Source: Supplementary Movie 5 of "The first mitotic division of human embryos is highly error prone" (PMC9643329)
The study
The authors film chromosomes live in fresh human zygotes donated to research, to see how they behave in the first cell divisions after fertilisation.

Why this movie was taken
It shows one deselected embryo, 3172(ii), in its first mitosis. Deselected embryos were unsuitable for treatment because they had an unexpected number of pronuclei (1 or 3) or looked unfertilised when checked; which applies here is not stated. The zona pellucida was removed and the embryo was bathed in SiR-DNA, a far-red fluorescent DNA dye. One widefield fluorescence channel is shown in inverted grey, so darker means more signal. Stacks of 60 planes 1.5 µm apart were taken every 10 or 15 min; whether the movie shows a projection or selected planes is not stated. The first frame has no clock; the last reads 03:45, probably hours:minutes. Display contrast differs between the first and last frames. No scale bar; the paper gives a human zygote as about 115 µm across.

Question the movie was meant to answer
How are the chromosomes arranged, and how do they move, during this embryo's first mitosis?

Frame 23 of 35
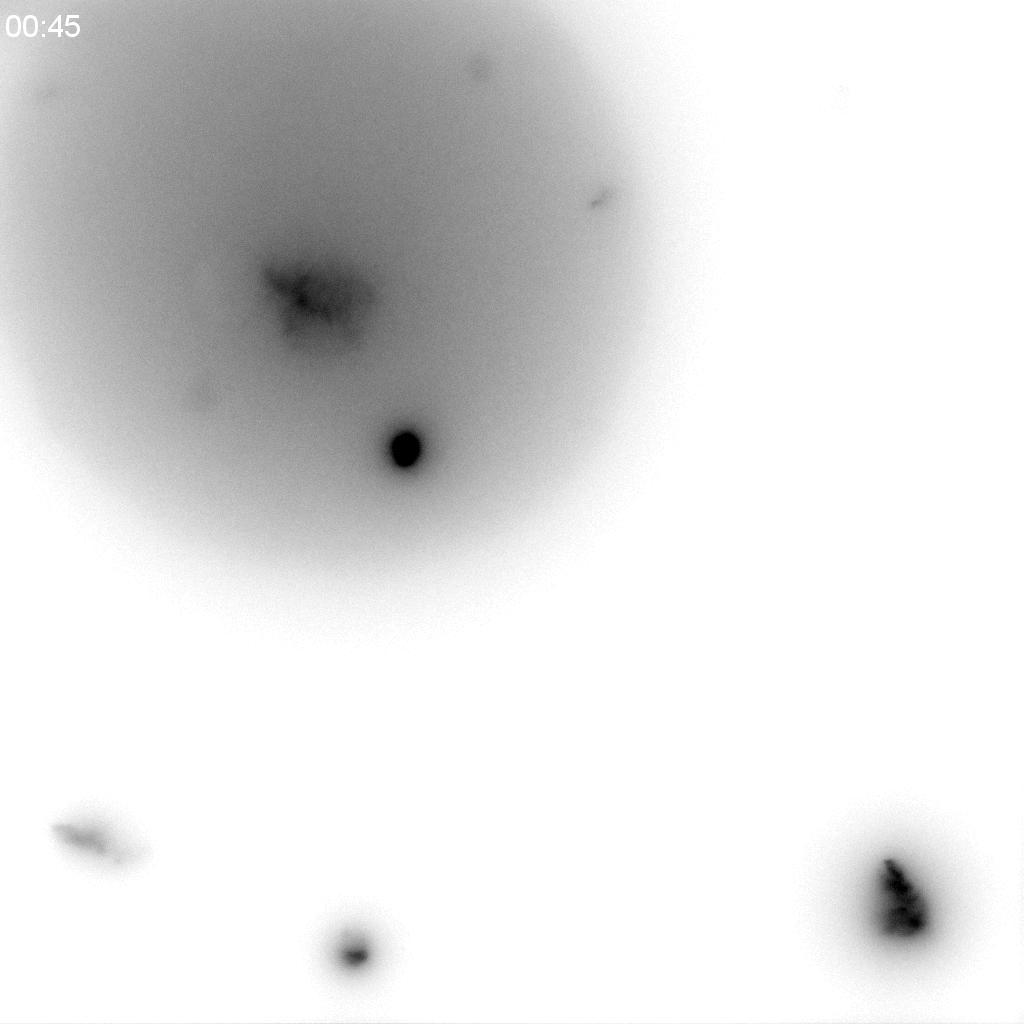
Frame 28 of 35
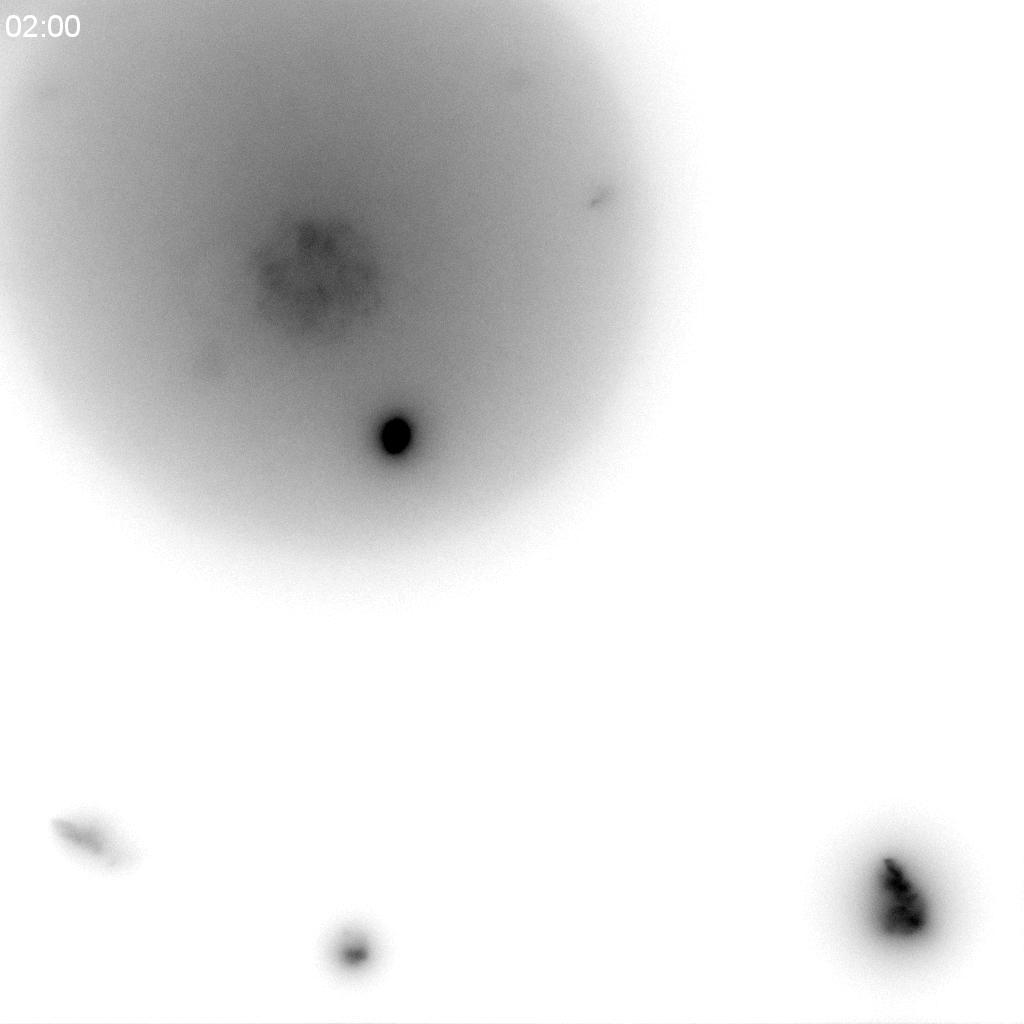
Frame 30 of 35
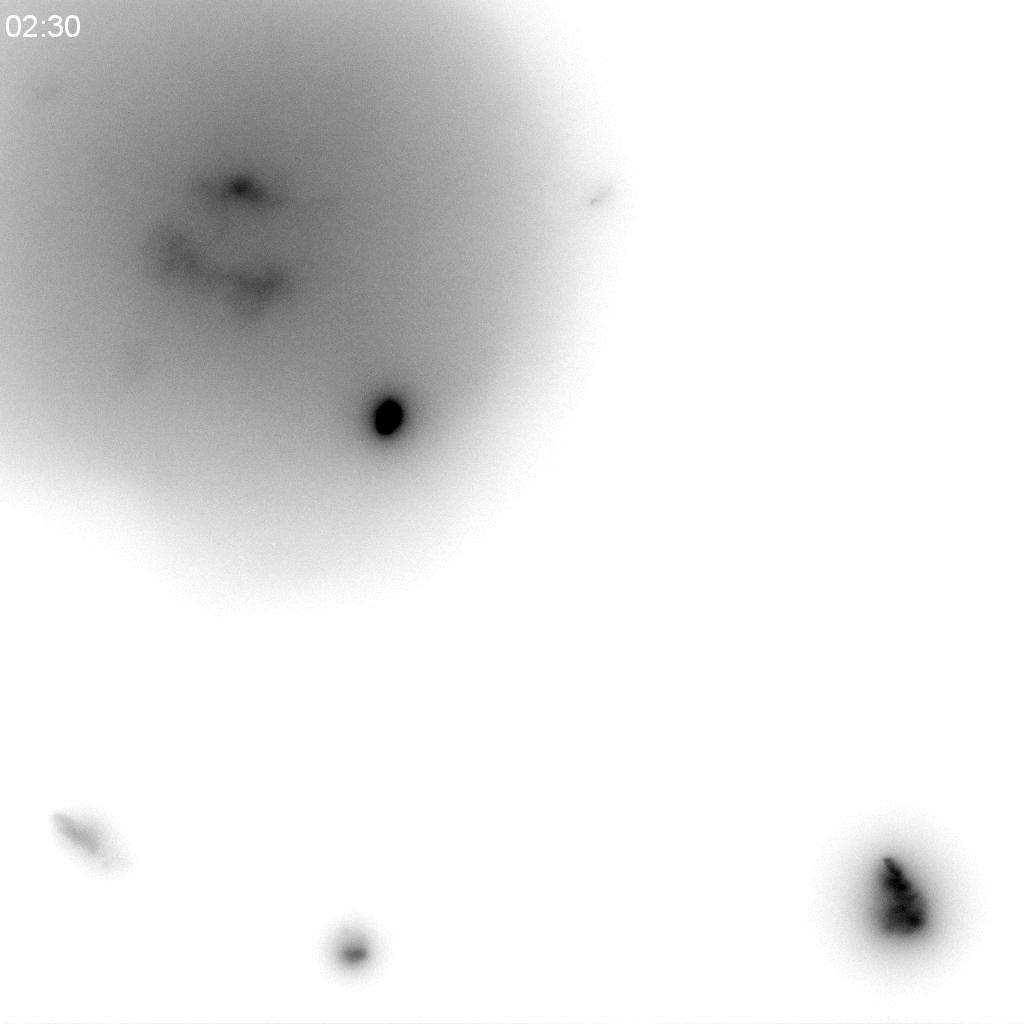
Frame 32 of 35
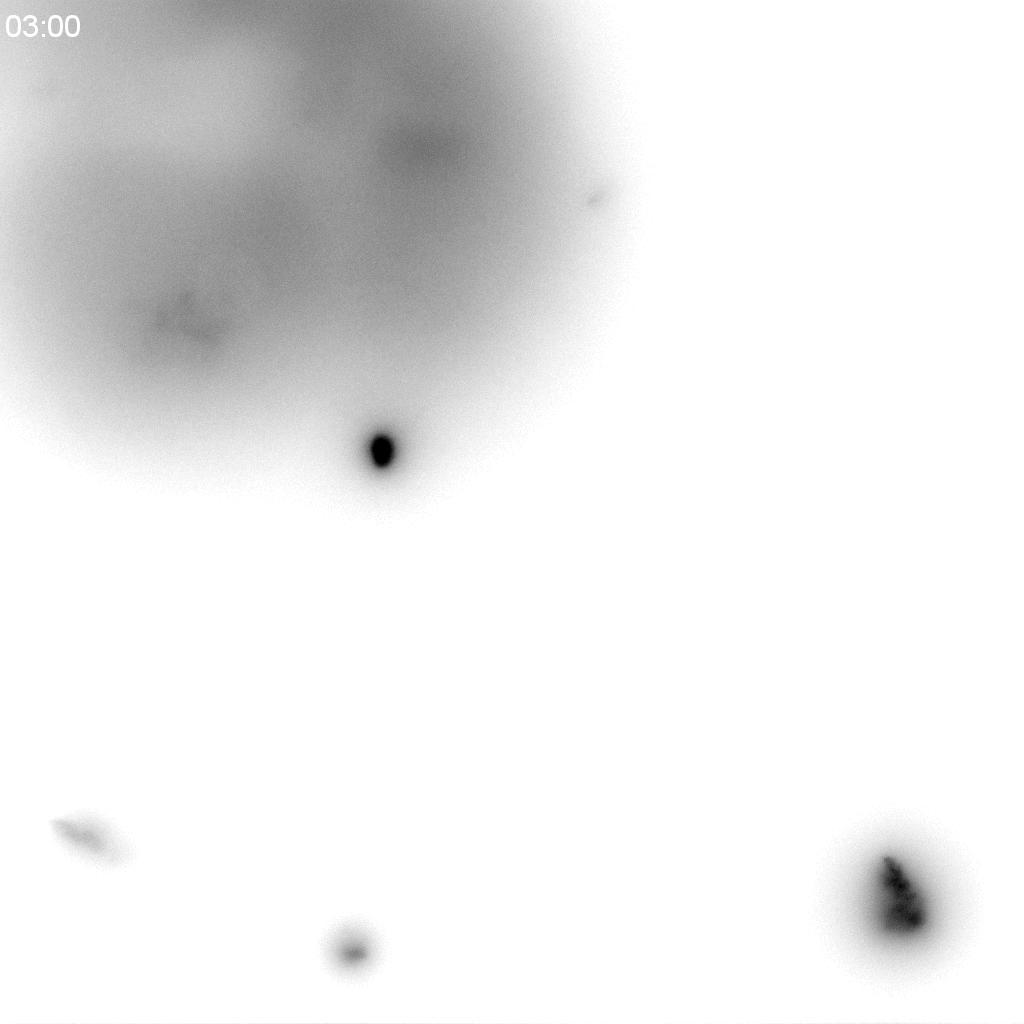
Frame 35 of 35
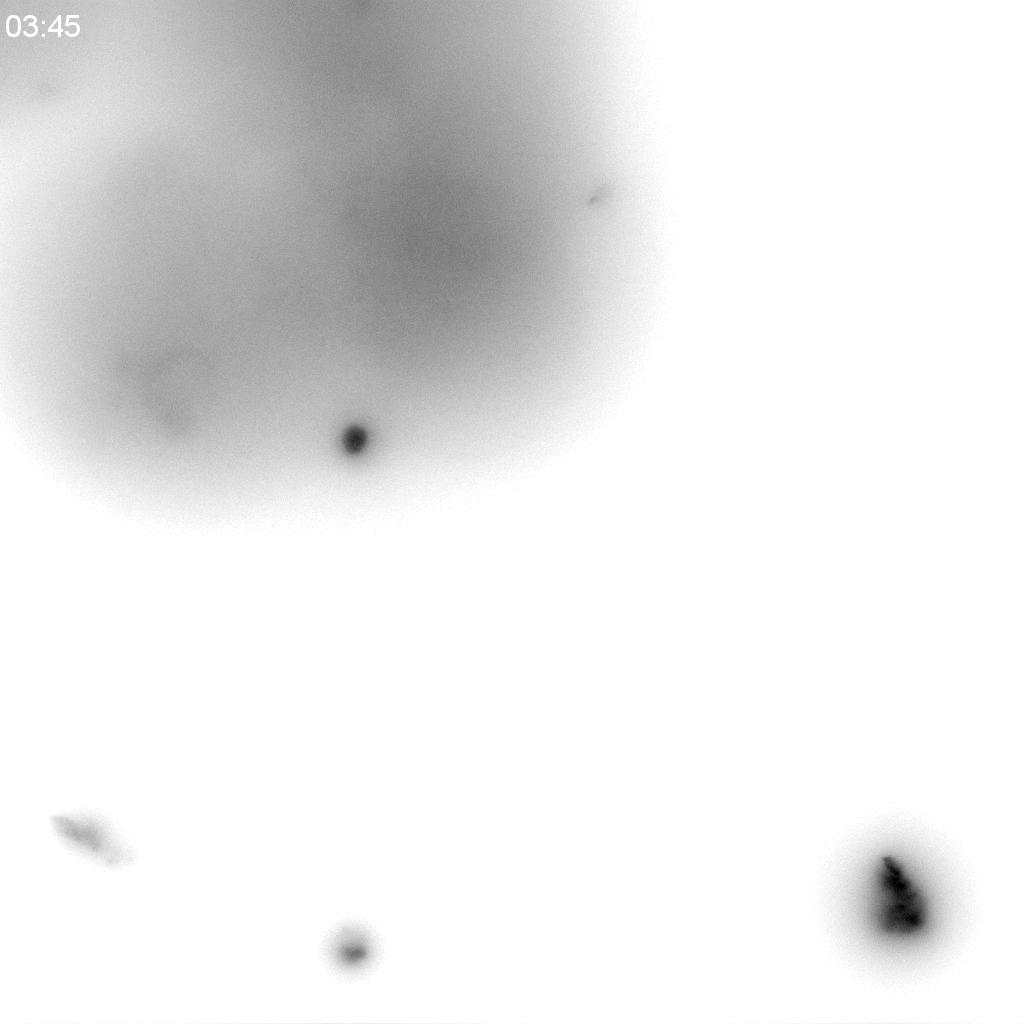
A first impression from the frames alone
The star turns into a round rosette before distinct sets appear. Seen: the compact, four-cornered mass of 01:45 is replaced at 02:00 by a wider, paler, round cluster of small clumps. By 02:15 this has opened into a mass and a crescent that together look like a broken ring. The polar body stays sharp. Established: a simple bipolar anaphase seen side-on splits a plate into two parallel bars. Inference: chromatids from crossing plates may first spread in several directions or along the viewing axis, so the rosette could be several young anaphase sets superimposed. Alternatively, the spindle complex turned face-on just before anaphase, or cohesion was lost before poleward pulling became organised. A 15-minute interval cannot separate these.

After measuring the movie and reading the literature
Round chromosome rosette is probably early anaphase
In one three-pronucleus human zygote the compact chromosome mass becomes, for one frame, a wider, paler, round cluster just before it splits; the paper labels that moment anaphase onset, and one of five other embryos viewed, which splits its chromosomes two ways, passes through a similar but less round shape.

The test that would decide this could not be run: there is no z-stack, kinetochore marker or fast sampling, so whether sisters are apart in the rosette is inferred.

When a cell enters anaphase, paired chromatids let go and move towards the poles. Seen exactly from the side, one plate becomes two bars. Seen obliquely, or with more than two poles, the young sets overlap and the plate appears to fade and swell before it opens.

The first reader noticed that the four-cornered mass in this zygote became a round rosette for one frame. The pixels confirm it. Between 01:45 and 02:00 the peak falls from 102 to 48, the bright core grows 2.4-fold and the axis ratio drops from 1.25 to 1.04; at 02:15 the object is in two pieces, at 02:30 in three. With a fixed threshold the outline barely grows (x1.05), so fading and rounding are the firmer parts. Polar body and debris sharpness do not change, and the vacuole stays visible.

The reader suggested superimposed young anaphase sets, perhaps because plates cross. The first half is supported; the second is not required. In 1 of 5 other movies, a bipolar division with a lagging chromosome (Movie 3), the plate fades (95 to 51), widens (x1.85) and approaches roundness (1.75 to 1.18), and its long axis turns about a right angle as two sets part. Fading recurs in 3 of 3 movies quantified, but Movies 1 and 2 stay elongated at onset (1.54 and 2.02) and the multipolar Movie 9 shows no clean rosette. Roundness is thus uncommon in this sample; viewing angle and number of poles are plausible, untested reasons.

A face-on turn fits poorly, because the sets separate within the image plane 15 minutes later. Cohesion loss before organised pulling cannot be excluded, but nothing here demands it.

The paper already has this frame. Supplementary Fig. S2a shows it labelled 'anaphase onset', identifies the embryo as 3PN, and follows with three arrowed sets and a lagging chromosome. Fig. S3a scores it as multipolar. The text mentions perpendicular plates without describing the rosette, and a reviewer doubted that two perpendicular spindles could be inferred. A later study of human zygotes saw three poles directly with a Y-shaped plate and multipolar segregation.

Verdict: a real, correctly seen and probably ordinary early-anaphase frame, already shown and labelled in the source. A z-stack at 02:00, or filming every one to two minutes with a kinetochore marker, would settle the remaining doubt.

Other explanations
(a) Spindle complex, or one of two plates, turned face-on with sisters still paired: about 10%. For: a plate seen end-on looks round and paler, and a filled disc fits. Against: a face-on plate would send its sets along the viewing axis, yet by 02:15 they separate in the image plane, needing a second large turn within 15 min; vacuole and polar body show no matching turn, though a spindle can turn without them. Untested without a z-stack.
(b) Cohesion lost before organised pulling (isotropic scatter): about 7%. For: the cluster is broad and nearly isotropic (1.04), rounder than any comparison. Against: organised sets appear by the next frame, and one bipolar embryo shows a similar intermediate. Not excluded.
(c) Focus shift or different projected planes: about 3%. For: Fig. S2a lists different z-ranges (27-58 at metaphase, 25-50 at onset). Against: these largely overlap, polar body and debris sharpness are unchanged, and the figure shows the same rosette.
(d) Crossing plates as the necessary cause of the rosette: not supported as necessary, since 1 bipolar division comes close; they may still explain the extra roundness here.

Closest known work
Nearest: PMC9643329 (source; opened): same embryo, same frame, labelled anaphase onset. Left as new: only the measured fading and roundness and the comparison with Movie 3, which do not amount to a new finding.
PMC11199590 (opened by passage search): live human 2PN zygotes with DNA and tubulin dyes; a three-pole spindle gives a Y-shaped plate, then multipolar segregation; a low-aspect-ratio spindle appears dual. Same: star/Y plate to several sets. Different: poles seen directly, 2PN, no rosette in the passages read.
PMC9528162 (opened by passage search): bovine multipolar zygotic divisions with tripolar or private parental spindles. Different: species, emphasis on haplotypes.
PMC8563290 (abstract opening only): dual spindles in bovine zygotes.
PMC3149067 (abstract opening only): chromatid scattering after extended metaphase; a model for rival (b), but under experimental arrest.

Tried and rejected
A first segmentation merged the polar body with the chromosomes, and a second masked part of the chromosome mass in frames 20-27; those chromosome values were discarded and redone with a fixed polar body mask. Integrated intensity was rejected as evidence of DNA loss: it falls 20% here (588k to 468k) and 21% in Movie 3 (761k to 604k), as a projection could give. Clump counting was rejected as a chromosome count. The frame 29 disk integral in Movie 1 was ignored because its sets lie near the background ring. The radial profile was not used to separate a flat disc from a filled ball. The long-axis angle at frame 28 was ignored because the ratio is 1.04.

